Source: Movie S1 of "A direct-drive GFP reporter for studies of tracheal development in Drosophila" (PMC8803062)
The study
The authors build a transgenic Drosophila line in which regulatory sequence from the breathless (btl) gene, which encodes an FGF receptor expressed in the trachea, is placed directly in front of a nuclear GFP, without the GAL4/UAS system. They examine where the reporter is expressed in embryos and larvae.

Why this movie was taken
It is part of the description of the reporter in larvae, and a test of its use in living animals. It shows a living larva carrying btl-nGFP, cited with the third-instar larvae; the stage is not stated in a caption of its own. Green is GFP fluorescence, designed to go to nuclei. The larva was mounted on a 3% agar base and pressed under a taped cover slip to limit its movement, and filmed on a Zeiss Axioskop2 Plus microscope. Single panel. Frame interval, playback speed, scale and body orientation are not given; nor is it stated whether the stage was moved during filming.

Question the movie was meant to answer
Where is GFP signal seen in the living larva, and how well can it be followed while the animal is alive?

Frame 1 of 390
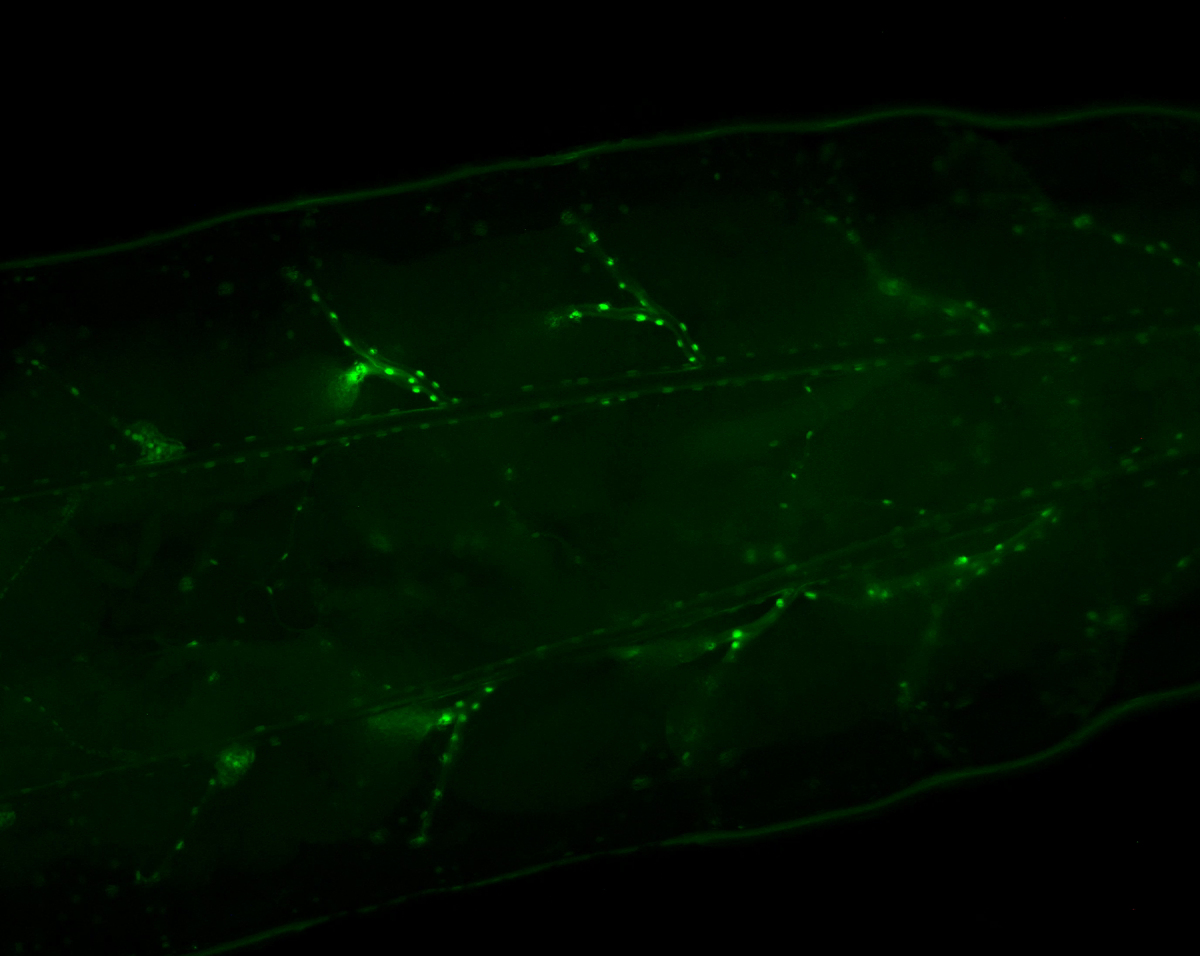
The larva's tracheal system is an air-filled epithelial network that delivers oxygen directly to tissues. Two dorsal trunks run the length of the body, and segmental branches lead from them towards muscle, gut and body wall. Breathless receives the FGF ligand Branchless, which guides branch outgrowth in embryos and later influences terminal sprouting and tracheal progenitors. Here btl regulatory DNA drives nuclear GFP directly, so signal reports reporter activity plus GFP persistence, not receptor signalling. The movie tests whether these nuclei can be followed in a living, moving animal.

The network is already built: both trunks are lined by spaced, elongated nuclei along their walls, as expected of a single-layered tube. Nuclei in many lateral branches shine much brighter than trunk nuclei, suggesting stronger reporter expression, though focus and nuclear size also contribute. Between the trunks, thin branches carry only a few nuclei in single file; they are probably dorsal branches. Compact groups of small nuclei beside some lateral branches could be imaginal tracheoblasts, the progenitors of adult trachea, but this marker alone cannot identify them. Hazy glow near some branch bases is probably out-of-focus tissue, and the faint body outline is probably cuticle autofluorescence. One frame cannot yet show movement.

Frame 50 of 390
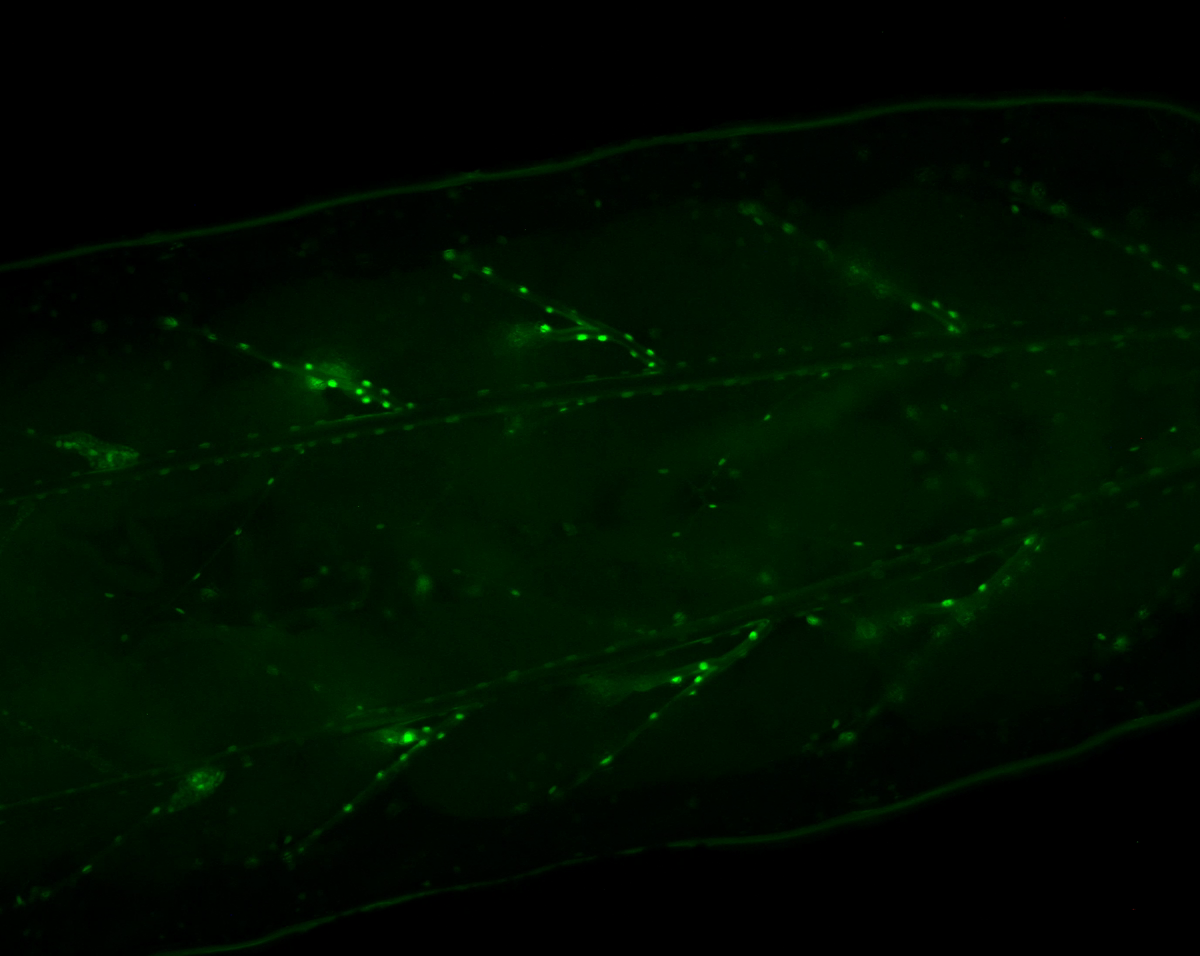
The larva's body wall is contracting in a wave that runs from segment to segment, probably crawling-type peristalsis persisting under the cover slip. A shallow indentation travels along one flank, and the lateral branches of both sides swing in the same direction, one segment pair after another. Their far ends move well ahead of the trunk-side bases, which hardly move along the body, so the branches become straighter and more oblique. The network then stays nearly still. In the last few frames the order reverses: trunks and branch bases slide the same way while the far ends hold position. Such unequal displacement argues against stage drift alone. It suggests that the far ends are tethered to body wall or nearby tissue, while the trunks slide inside the body at a different time, perhaps together with the gut. Without known orientation, forward and backward waves cannot be told apart.

The branch nuclei keep their order, so the epithelium is bending and stretching passively, without visible cell rearrangement. Changes in their brightness probably reflect focus more than btl reporter activity; nuclei in the thin branches between the trunks are harder to follow.

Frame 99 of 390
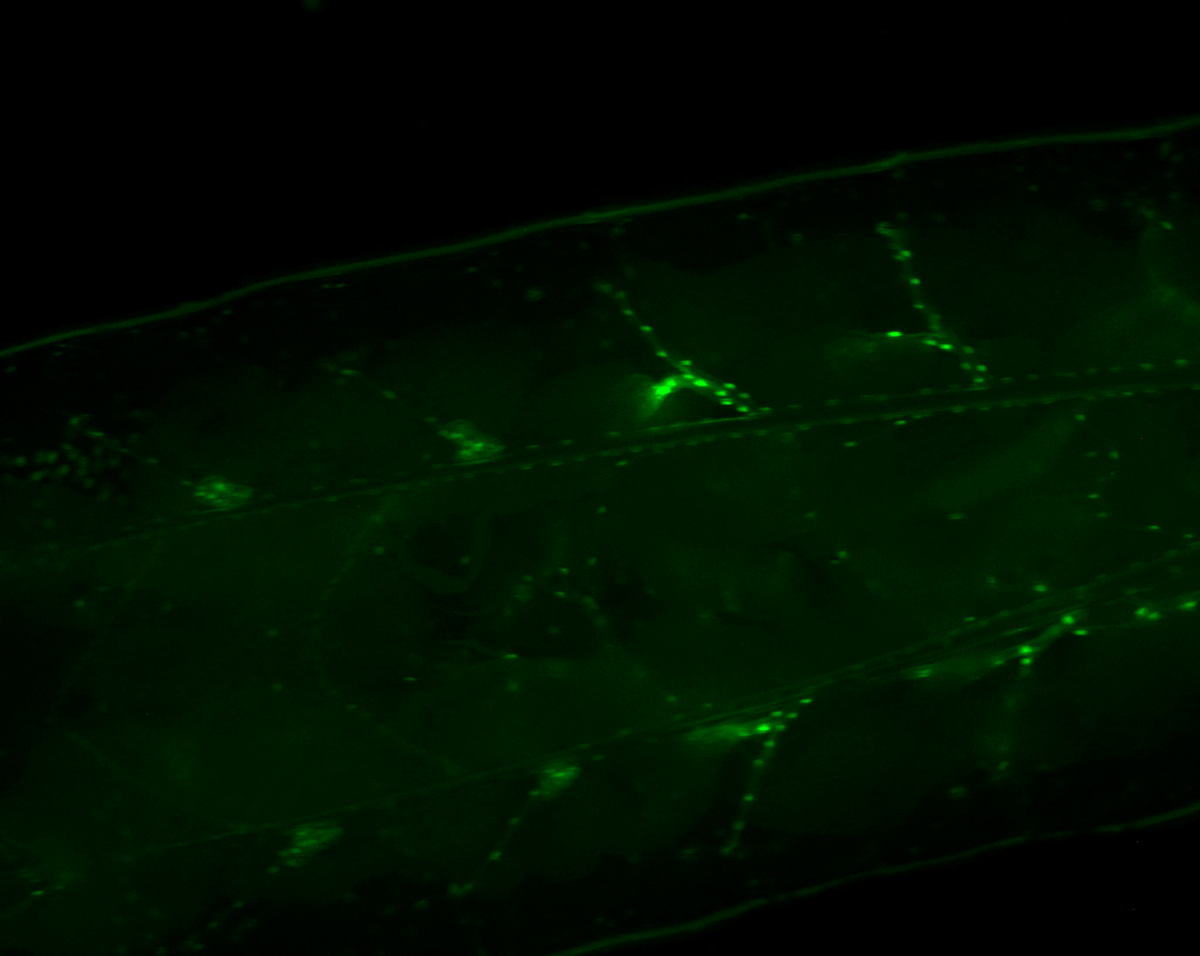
The larva is preparing another contraction from the end where the first wave began. The trunks and branch bases keep sliding past the body wall in the direction of that wave, so the far ends are left behind and the branches steepen, undoing the earlier swing. In the image the far ends of successive segments shift back by nearly equal amounts, so the body wall moves as one piece there, probably with the stage. At the end where the wave began, spacing between branch bases shrinks and the flank becomes scalloped, as expected if the segments there are contracting and pushing trunks and gut along. Nuclear order stays intact, which supports a pliable, tethered epithelium. Then trunks, branches and cuticle travel together over a much larger distance. A faint spot outside the larva moves equally, so this phase is probably stage or mount movement, not crawling.

A second left-right pair of compact nuclear groups comes into view, one segment on from the first. This segmental pairing strengthens the tracheoblast reading, but the identity remains a guess. A looser crowd of nuclei lies near one flank, its tissue unclear. A faint single file of nuclei arcs between the trunks, possibly paired dorsal branches joined at the midline.

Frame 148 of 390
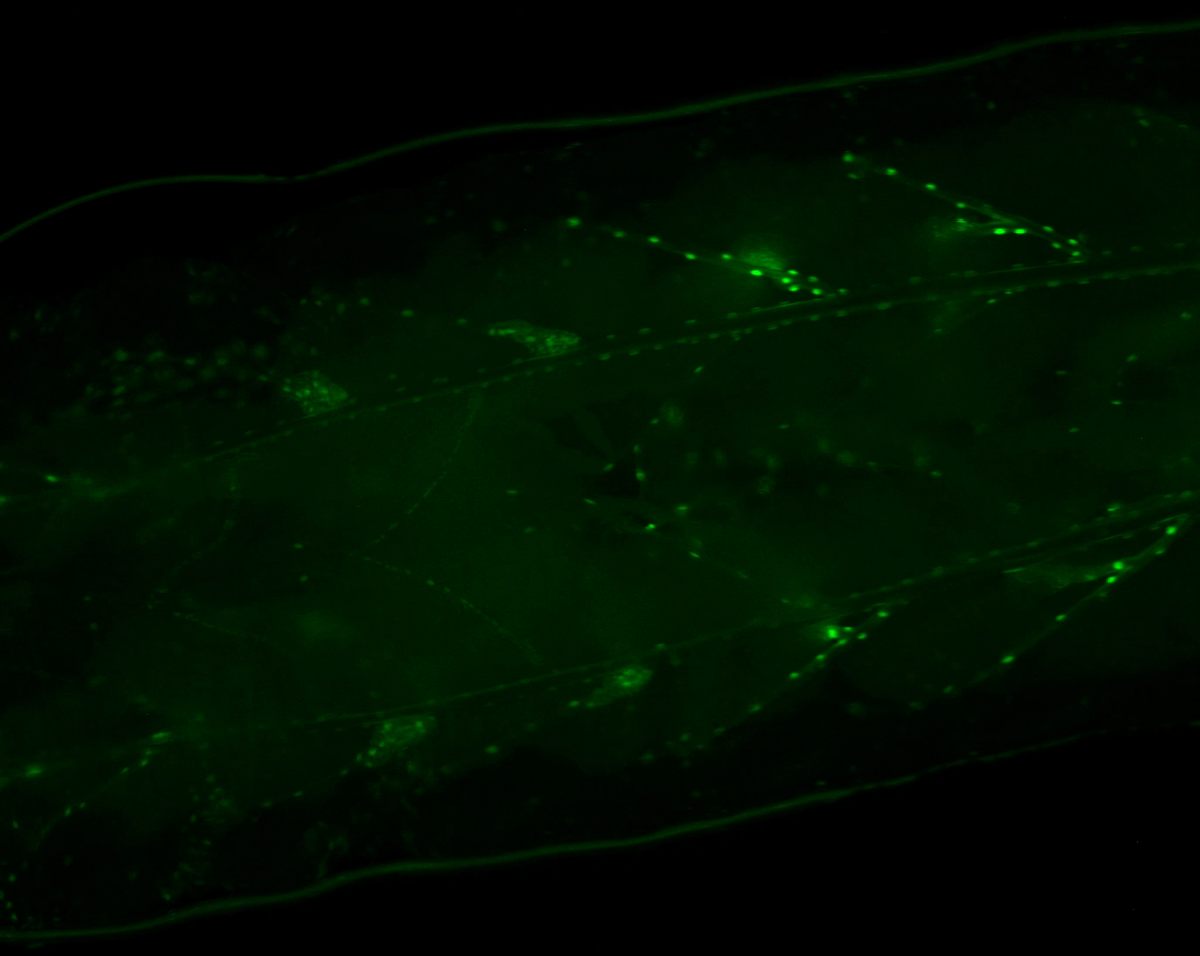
A second peristaltic wave runs through the body wall, again sweeping both flanks nearly together. After the stage movement ends and a brief pause, the whole larva shifts sideways as a unit, probably with the stage. The far ends of the branches furthest from the compact nuclear groups then swing first, the next pair follows, and the group-bearing segments come last. The far ends move in the wave's direction relative to their trunk-side bases, again pulling branches oblique and straight. This wave follows the trunk slide and end contraction seen in the previous interval, so the two look like successive phases of one crawling cycle. Late in the wave, the compact groups elongate along their branches, and the two groups on each side draw closer together, as expected if their segment is shortening and they share the strain.

Between the trunks, the arc of nuclei sharpens into a V whose midline tip is drawn the same way, and a similar file lies one segment on. This repetition strengthens the reading as joined dorsal branches, probably anchored to dorsal body wall. If the groups are anterior abdominal tracheoblasts, the wave would be running forward, but that remains a guess.

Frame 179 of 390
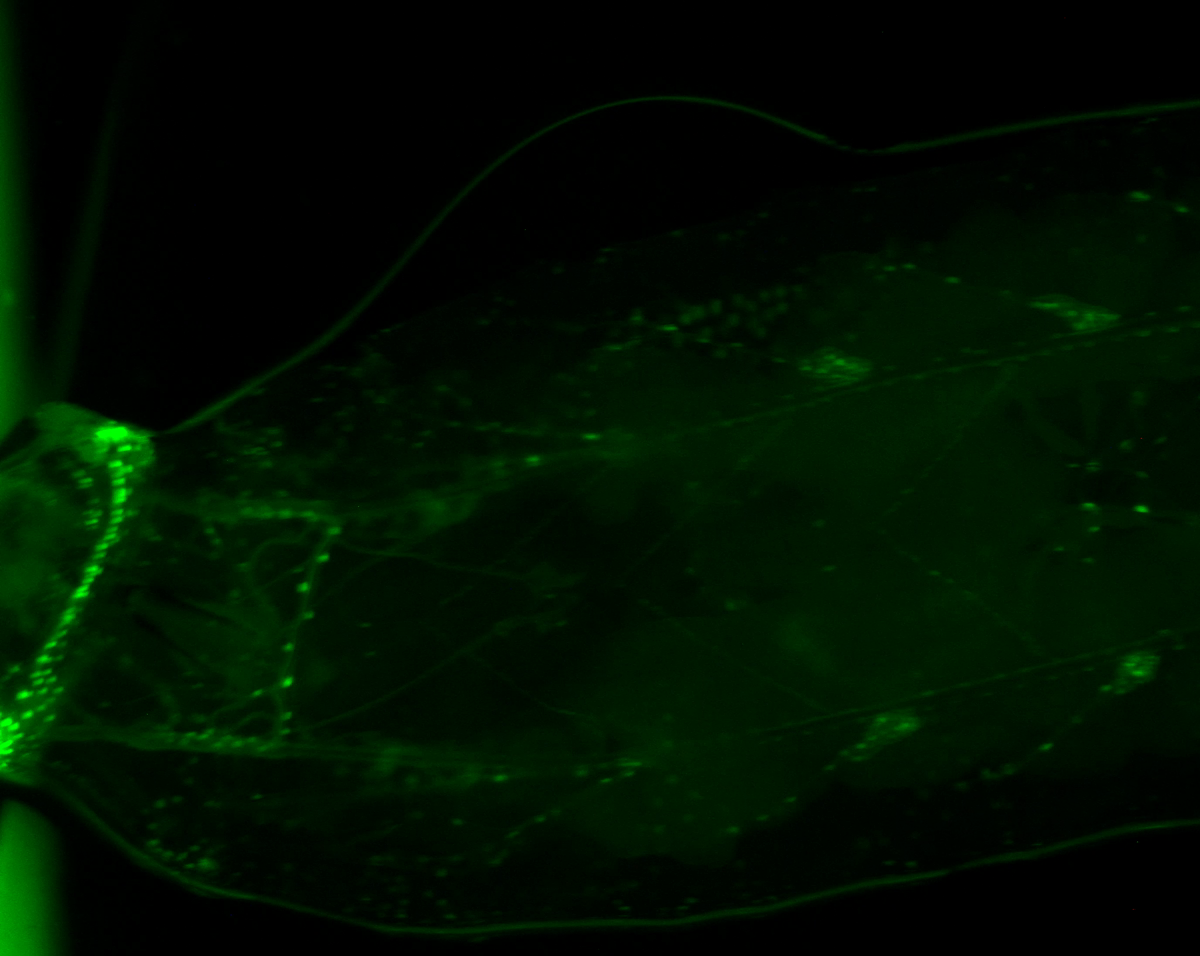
The body wall first relaxes: the compact nuclear groups in neighbouring segments move slightly apart, then keep their spacing. The larva next travels as a unit, slowly then faster, so this is probably stage movement following the animal to its tapering end. The thin outline that bulges away from one flank is probably the edge of fluid around the larva, not its body wall, since the space beneath it is as dark as the background. At the tapering end, one transverse tube with large, spaced nuclei joins the trunks, allowing air to pass between left and right. Since the trunks also narrow toward it, this is probably the anterior end and the tube probably the cerebral anastomosis. That supports forward peristalsis in the previous wave.

During the last part, the tube tilts. One trunk junction draws closer to the compact group on its side while the other barely moves, which points to one-sided muscle shortening and bending of the front end.

Beyond the tube, a dense, very bright band of nuclei crosses the narrowed neck. Its crowding differs from the trunk epithelium; it could be anterior spiracular, foregut or folded body-wall tissue, so its identity remains open.

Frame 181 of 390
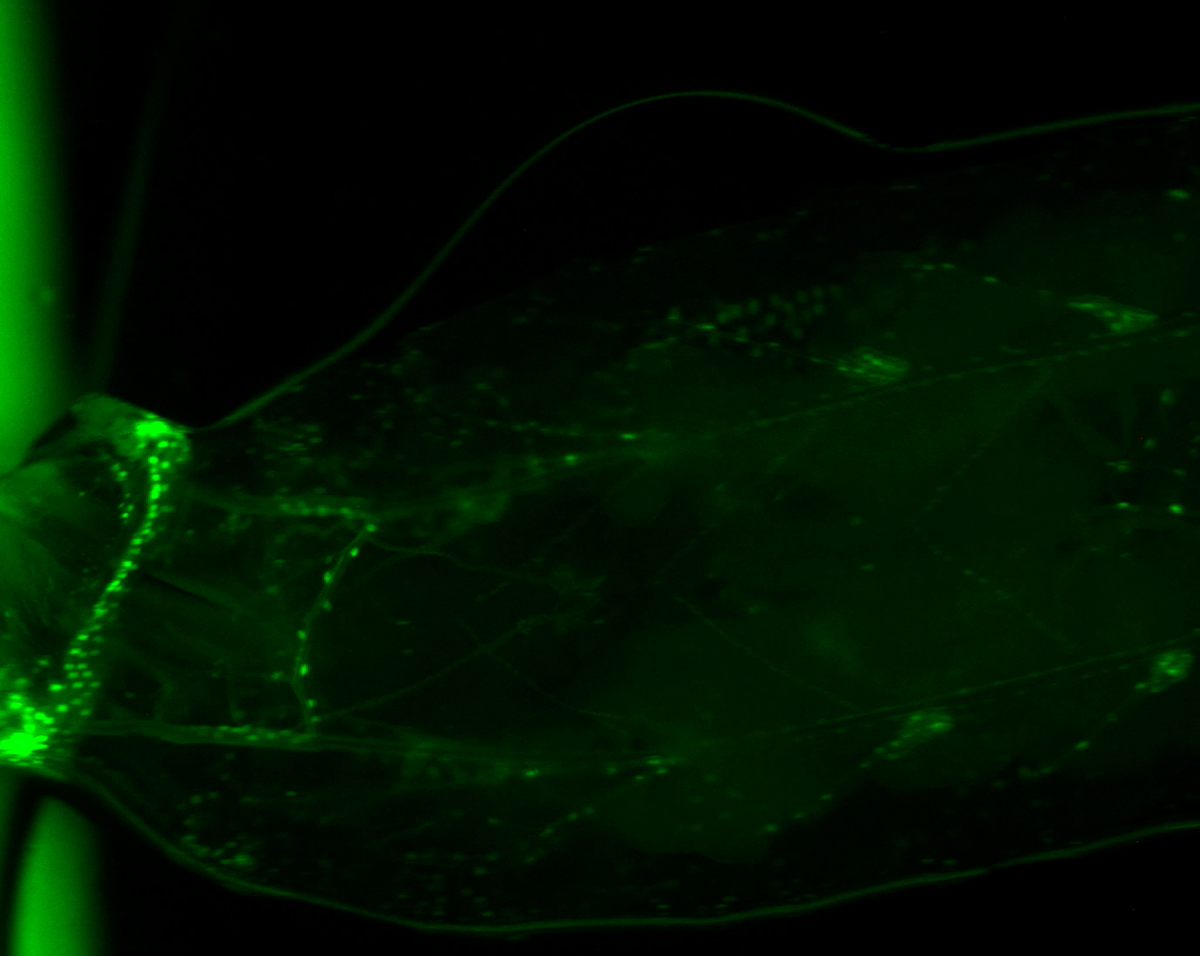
The larva's front end is deforming while the animal as a whole is carried along. Trunks, compact nuclear groups and the bright nuclear band shift together, faster in the second step, and the bright objects outside the animal move equally, so this shared shift is probably stage or mount movement.

Against it, the transverse tube bends: its middle nuclei lag behind both trunk junctions, so it bows toward the head. The junction nearer the head also lags slightly, moving a little away from the compact group on its side, while the opposite spacing hardly changes. Probably internal tissue, such as the pharynx or brain, is pushing or pulling the tube as front-end muscles contract, although slack under pressure is possible. The nuclei keep their order, so the epithelium flexes without rearranging.

The bright nuclear band holds its shape, and more of the tissue ahead of it comes into view, with fan-like streaks that may be cuticle folds or muscle. The band's identity stays open.

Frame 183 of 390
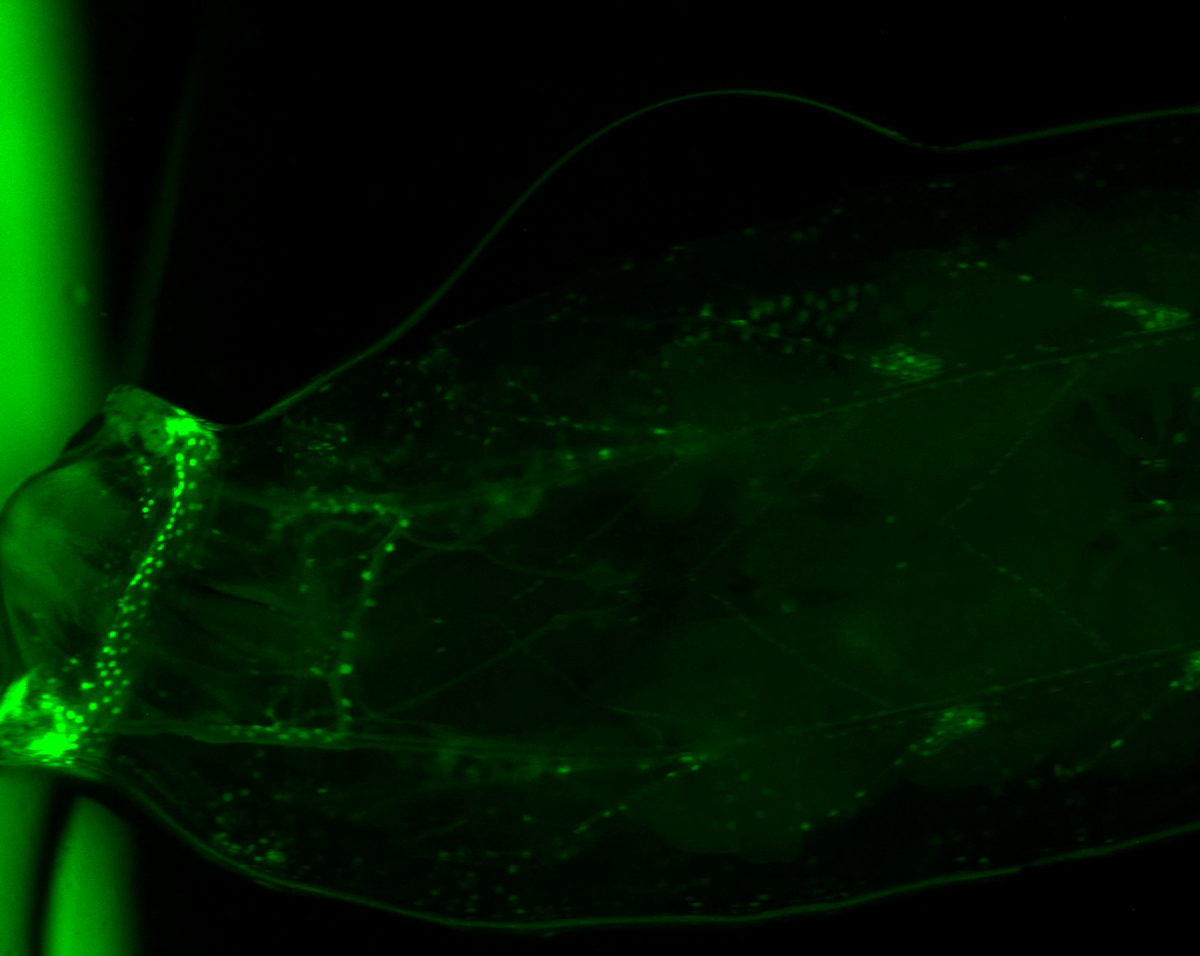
The transverse tube, probably the cerebral anastomosis, is recoiling from its bend toward the head. The larva is still carried along with the objects outside it, so stage or mount movement continues, but more slowly in the second step. Against that shared shift, the tube's middle nuclei move tailward faster than both trunk junctions in each step, so the bow flattens. Streaked tissue between the tube and the bright nuclear band seems to move the same way, so retracting pharynx or its muscles may be carrying the tube. The quick reversal, with nuclear order kept, suggests elastic bending and weakens the slack explanation.

The bright band moves with the body wall and now resolves into a dense row of nuclei with looser ones alongside, joining a brighter cluster at each flank. One trunk runs straight into one cluster, so the clusters are probably anterior spiracular tissue and the row perhaps epidermis at a fold. A rounded, streaked head region lies beyond, supporting the anterior assignment.

